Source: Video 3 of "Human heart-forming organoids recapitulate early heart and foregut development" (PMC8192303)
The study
The authors embed single aggregates of human pluripotent stem cells (5,000 cells seeded per aggregate) in Matrigel and direct them towards heart tissue with two small molecules, the WNT activator CHIR99021 and then the WNT inhibitor IWP2. They examine the tissues that form and their activity.

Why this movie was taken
It is part of the basic description of organoid activity; it is one of several calcium recordings of individual organoids. The whole organoid was loaded for 1 h with Rhod-4, a calcium-sensitive dye (brighter when calcium rises), returned to culture medium for 1 h, then filmed on a Zeiss Observer Z1 microscope. Single greyscale panel, no labels. No gene knockout is stated for this organoid; its cell line and exact age are not given (organoids were generally analysed on days 10 to 13 of differentiation). The paper's terms for the organoid's regions, from centre outwards, are inner core, myocardial layer and outer layer. No clock is printed and the frame interval is not stated. Scale bar 500 µm.

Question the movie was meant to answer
Does the calcium signal change over time in the organoid, and if so, where and in what spatial pattern?

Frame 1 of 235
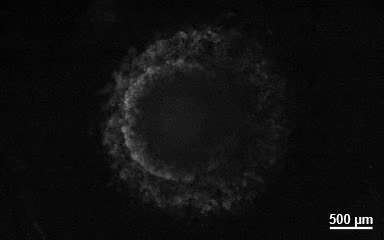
This heart-forming organoid is a self-organised tissue about 2 mm across, in which WNT activation followed by WNT inhibition has steered pluripotent cells toward heart. It should have an inner core, a ring of cardiomyocytes (the myocardial layer) and a looser outer layer, which in these organoids also contains cardiomyocytes, mixed with posterior foregut endoderm (PMC11567889). In stem-cell-derived cardiomyocytes, calcium entering through L-type channels, together with release from the sarcoplasmic reticulum, raises cytosolic calcium, and SERCA refills the store (PMC3069979); the sodium-calcium exchanger also helps clear it. Gap junctions pass excitation between neighbours, so a coupled layer should fire as a travelling wave, either from a pacemaker site or circling the ring as re-entry. Rhod-4 lets the recording test whether this happens, and in which layer.

In this frame Rhod-4 signal is low overall. A thin crescent bordering the dim core, probably part of the myocardial layer, is brightest along one side and fades opposite, while the patchy outer layer glows weakly all round. A single frame cannot tell whether the crescent is at rest or in the middle of a calcium transient, because faint display alone does not mean low calcium. Uneven dye loading, tissue thickness or focus could equally explain the asymmetry, and poor dye or light penetration could darken the core; only change over time will separate these.

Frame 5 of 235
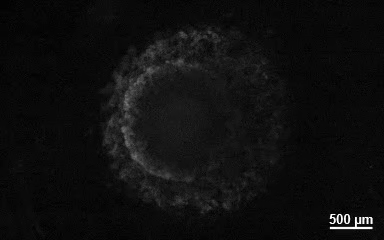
A wave of raised calcium is leaving the crescent and moving into the dim side of the ring, so the organoid is active, not resting. Rhod-4 signal along the lower flank falls by about 10% over these frames, while the upper tip of the crescent stays near the level it already had. Beyond that tip, the dim tissue bordering the core rises by nearly a fifth. Loss of signal behind, a plateau at the tip and gain ahead mean that neighbouring cells raise calcium one after another, as gap-junction-coupled cardiomyocytes would. Bleaching, focus drift or flicker would not produce opposite changes in an ordered row.

The bright crescent itself keeps its position and cell-scale texture, so its brightness is mostly a standing difference in dye loading, thickness or focus, with the calcium change riding on top. In the flank, SERCA and the sodium-calcium exchanger are probably clearing calcium from a transient that began before filming. The tissue shows no clear inward pull. Where this wave started cannot be told from its tail alone.

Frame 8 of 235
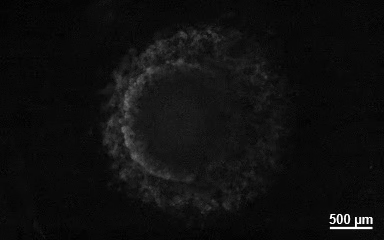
The crescent reaches the low point of its calcium cycle while the wave crosses the far, dim side of the organoid. Rhod-4 signal in the lower flank bottoms out at about frames 6 to 7, and the upper tip is still falling. Over the same frames the outer tissue on the upper part of the dim side brightens, and so does the lower part of that side at about frame 7. The dim side is therefore excitable tissue, although its weak signal hides this at normal brightness. The outer tissue there brightens with its own cell-scale pattern, so it probably contains cardiomyocytes; scattered light alone would be expected to look smooth.

The fall in the crescent is the recovery phase of a transient, with SERCA and the sodium-calcium exchanger bringing calcium toward its diastolic level. Bleaching is a poor explanation, because one side dims while the other brightens. The crescent's outline shows no clear contraction or relaxation.

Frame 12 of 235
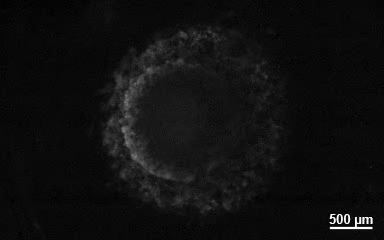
A new calcium beat starts in the lower flank of the crescent. Rhod-4 signal there climbs by nearly a fifth from its low point, is halfway up by about frame 10 and peaks near frame 12. The outer tissue beside this flank rises roughly one frame earlier, so the beat may begin in the outer layer and enter the myocardial layer from there. The lower tip of the crescent and a faint patch on the core border just past it follow by about frame 11 to 12, while the upper tip is still near its minimum. Excitation is thus leaving the flank, with its clearest early spread along the lower arm.

The cells are probably depolarising, with calcium entry and store release outpacing clearance. The crescent's texture stays in place and the band broadens toward the core, so dim or deeper active cells, or light scattered from the band, probably add to the glow. The far side of the organoid, which the previous wave reached last, is at its high level near frame 10, when the flank is already firing again. Recovery of calcium in the last region thus overlaps the start of the next beat.

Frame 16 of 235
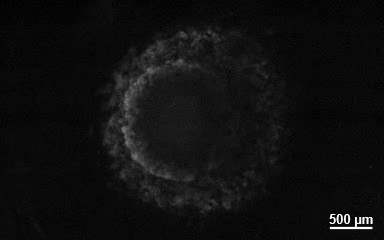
The beat sweeps up the crescent and arrives at its upper tip. Rhod-4 signal in the lower flank is already falling from its peak at about frame 12, the upper flank peaks near frame 15, and the upper tip rises by about a fifth between frames 13 and 16. The rise therefore moves along the layer while each stretch behind it starts to clear calcium, which is what conduction through gap-junction-coupled cardiomyocytes should look like. From flank to upper tip the delay is about 5 frames.

The other arm of the wave passed the lower tip and the patch beyond it at about frames 11 to 14, so the flank feeds both directions. The outer tissue on the dim side becomes fainter now, and this is the real falling phase of the previous beat there. The bright spots stay in place, with no clear contraction, so tissue shift does not explain the sequence.

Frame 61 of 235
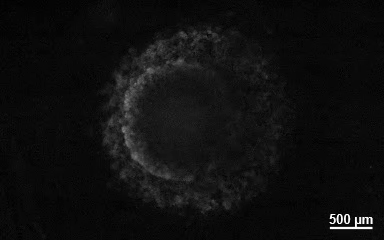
The organoid beats with a steady rhythm. Three more calcium waves start in the lower flank, at about frames 25, 40 and 55, each close to 15 frames after the last. Every wave runs from the flank to the upper tip in about 5 frames and onward into the dim side, whose upper outer tissue peaks at about frames 22, 39 and 53; these are the ends of the waves begun at 10, 25 and 40. At frame 61 the flank is past its peak and the upper tip is rising to its maximum. A stable pacemaker region probably triggers each wave, and similar raised levels show no obvious bleaching.

The lower part of the dim side does not follow every beat. It gave no new rise after the beat of frame 10, fired about 5 frames after the beat of 25, and fired about 11 frames after that of 40. Weakly coupled or slowly recovering cells there probably cannot keep up with the rhythm. Bright spots barely move, so tissue displacement explains the changes poorly.

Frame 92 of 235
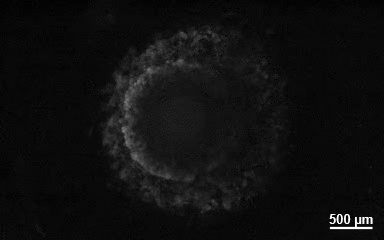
Cardiomyocytes in the probable myocardial layer keep cycling calcium in a steady rhythm, with beats starting in the lower flank at about frames 70 and 85. Rhod-4 signal rises there over about 6 frames and falls over about 9, as expected if channel-gated entry and store release are quick while SERCA and the sodium-calcium exchanger clear calcium more slowly. The period remains close to 15 frames.

In the latest beat the lower flank is halfway up at frame 85, the patch beyond the lower tip at about 88 and the upper tip at about 90, so the wave leaves the flank in both directions. The outer layer shares the rhythm: beside the flank it rises slightly before the crescent, and on the upper dim side it peaks late, near frames 69 and 83. The lower dim side stayed quiet after the beat of frame 55 and then fired about 7 frames after that of 70. Skipped beats there now recur, which suggests a local conduction block rather than a failing pacemaker. The similar raised level argues against marked bleaching.

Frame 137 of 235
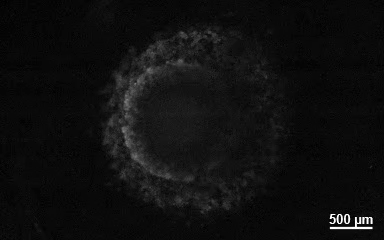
The organoid is still beating at the same rhythm, about three beats after frame 92, so a stable pacemaker probably still drives it. Beats start in the lower flank at about frames 100, 115 and 131. In the latest one the flank has peaked by 133, the patch beyond the lower tip is halfway up at about the same time, and the upper tip rises near 135 and is near its maximum now. Independently firing cells would be unlikely to keep that sequence, so it supports excitation spreading both ways along gap-junction-coupled cardiomyocytes.

The upper dim side follows each beat about 10 frames after the flank. The lower dim side is less reliable: it fired about 9 frames after the beat of 85, skipped that of 100, and fired about 7 frames after that of 115. A longer delay followed by a missed beat resembles Wenckebach conduction, in which tissue recovers a little less each time until it fails once. Without a frame interval, neither beat rate nor conduction speed can be given in real time. The core centre shows almost no cycle, and similar raised levels suggest little bleaching or calcium overload.

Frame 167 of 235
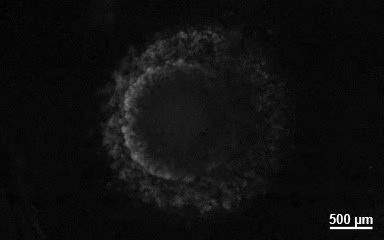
The probable myocardial layer keeps its calcium rhythm, with beats from the lower flank at about frames 145 and 161 and no clear change in resting level. In the latest beat the patch beyond the lower tip is halfway up near 163 and peaks at about 165, and the upper tip rises at 166 and is almost full now. The patch also falls before the upper tip does, so the lower arm of the wave is consistently the earlier one. One dominant pacemaker region near the lower flank, or in the outer tissue just beside it, again explains the order.

Excitation continues from the upper tip into the dim side, where the core border peaks near 157 and the outer tissue near 160. That side is therefore excitable and its dimness probably comes from dye, thickness or focus. Its lower part fired about 8 frames after the beat of 131 and skipped that of 145. It is firing again now, about 6 frames after the beat of 161, so the short-delay response returns once a beat has been missed. The similar raised levels suggest SERCA and the sodium-calcium exchanger still clear each beat's calcium.

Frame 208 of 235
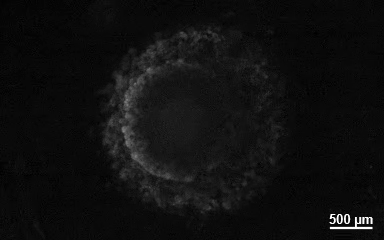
A new beat is rising in the lower flank while the previous wave is only now ending on the dim side of the organoid. The three beats in this stretch start at about frames 175, 191 and 206, so pacemaking stays regular. In the wave of 191 the upper tip rose near 195 and was clearest by about 198, the upper outer tissue of the dim side peaked near 204, and the far side, which rises about 12 frames after the flank, peaked near 207. Late-activated cardiomyocytes there are probably the last to fire, as excitation travels from the flank round the organoid.

The lower dim side fired about 8 frames after the beat of 175 and about 12 frames after that of 191. In the second case its two ends rose almost together, close to the time the upper wave reached the far side. Probably the short lower arm failed and the longer upper arm excited this region instead. The flank starts the next beat at about the same time as its lower arm, so this late wave is unlikely to drive it. The core centre shows no clear transient.

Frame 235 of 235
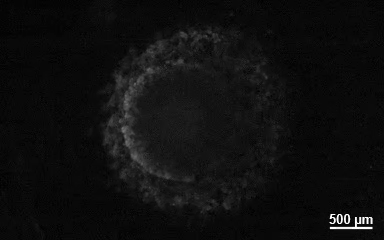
The recording ends as one calcium wave finishes and the next begins. The beat that started in the lower flank at about frame 221 passed the patch beyond the lower tip near 224 and the upper tip near 226. By now the upper tip is clearing calcium, the upper outer tissue of the dim side is near its late peak, and the flank is already rising again. The sequence and the 15-frame rhythm persist, favouring one dominant pacemaker region and gap-junction coupling.

The late brightening of the dim side recurs, with the upper outer tissue peaking near 219 and the far side near 221. Its lower part stayed dark after the beat of 206, which made the recurrence incomplete, and then fired only about 5 frames after the beat of 221. It has thus again rested for one beat after a long delay and recovered a short one.

Overall, each beat runs both ways from the lower flank, the longer upper arm reaching the far side late, while the core centre shows no clear transient. The film shows little obvious contraction, and cell identity and the pacemaker's exact site remain inferred.

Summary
Cells around the border of the inner core, probably cardiomyocytes of the myocardial layer, repeatedly raised and cleared calcium as a travelling wave. The lower flank of the crescent started 15 beats, 15.1 ± 0.3 frames apart (mean ± SD), and a new one was beginning at the end. Frame 1 already caught a wave in progress. Rhod-4 signal rose by about 19% in the flank and 24% at the upper tip in each beat, climbing over about 6 frames and falling over about 9.

Each wave left the flank in both directions. One arm reached the upper tip after about 5 frames and the far, dim side after about 12; the other passed the lower tip after about 2. In cardiomyocytes from induced stem cells, L-type channels and store release supply the calcium and SERCA takes it back up (PMC3069979). The raised level stayed steady, arguing against progressive overload or strong bleaching. The core centre changed by only about 1%, which scattered light could explain, and contraction was barely visible.

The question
Yes, calcium changes over time, rhythmically and in an ordered spatial pattern. It is strongest along the core border, but the outer layer takes part with the same order: earliest beside the lower flank and latest on the dim side. The average phase along the ring does not wind through a full turn, so a persistent single wave circling in one direction is not supported. It fits a source near the lower flank whose two arms approach each other on the dim side. Another organoid from the same study (Supplementary Video 2) does wind through a full turn, as a re-entrant wave would; such waves are known in rings of stem-cell-derived cardiomyocytes (PMC7070090). Real conduction speed and beat rate remain unknown because the frame interval is not given; the upper arm covers roughly 2.3 mm in about 12 frames.

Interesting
1. The lower part of the dim side skipped beats. It missed 5 of 15 (those starting near frames 10, 55, 100, 145 and 206), with longer delays before each miss and short ones after, like Wenckebach block. In the longest delays the upper arm may have excited it instead. I am confident of the skipped beats and moderately of the cause. Slow recovery or weak coupling could explain it; slower pacing should restore every beat, and connexin staining could test the coupling.

2. The outer tissue beside the flank rose about one frame before the crescent. The pacemaker may therefore lie in the outer layer, which also contains cardiomyocytes (PMC11567889), though an out-of-focus source is possible. I am moderately confident of the lead. Volumetric voltage imaging could map the origin and local ablation could test it.

3. Calcium cycled with little displacement, apparently under about 4 µm, and moving brightness could mimic even that. Contraction may be weak, constrained by Matrigel, out of plane or poorly coupled to excitation. I have low confidence in any one cause. Brightfield motion tracking with calcium imaging, with and without a myosin inhibitor, could distinguish them.

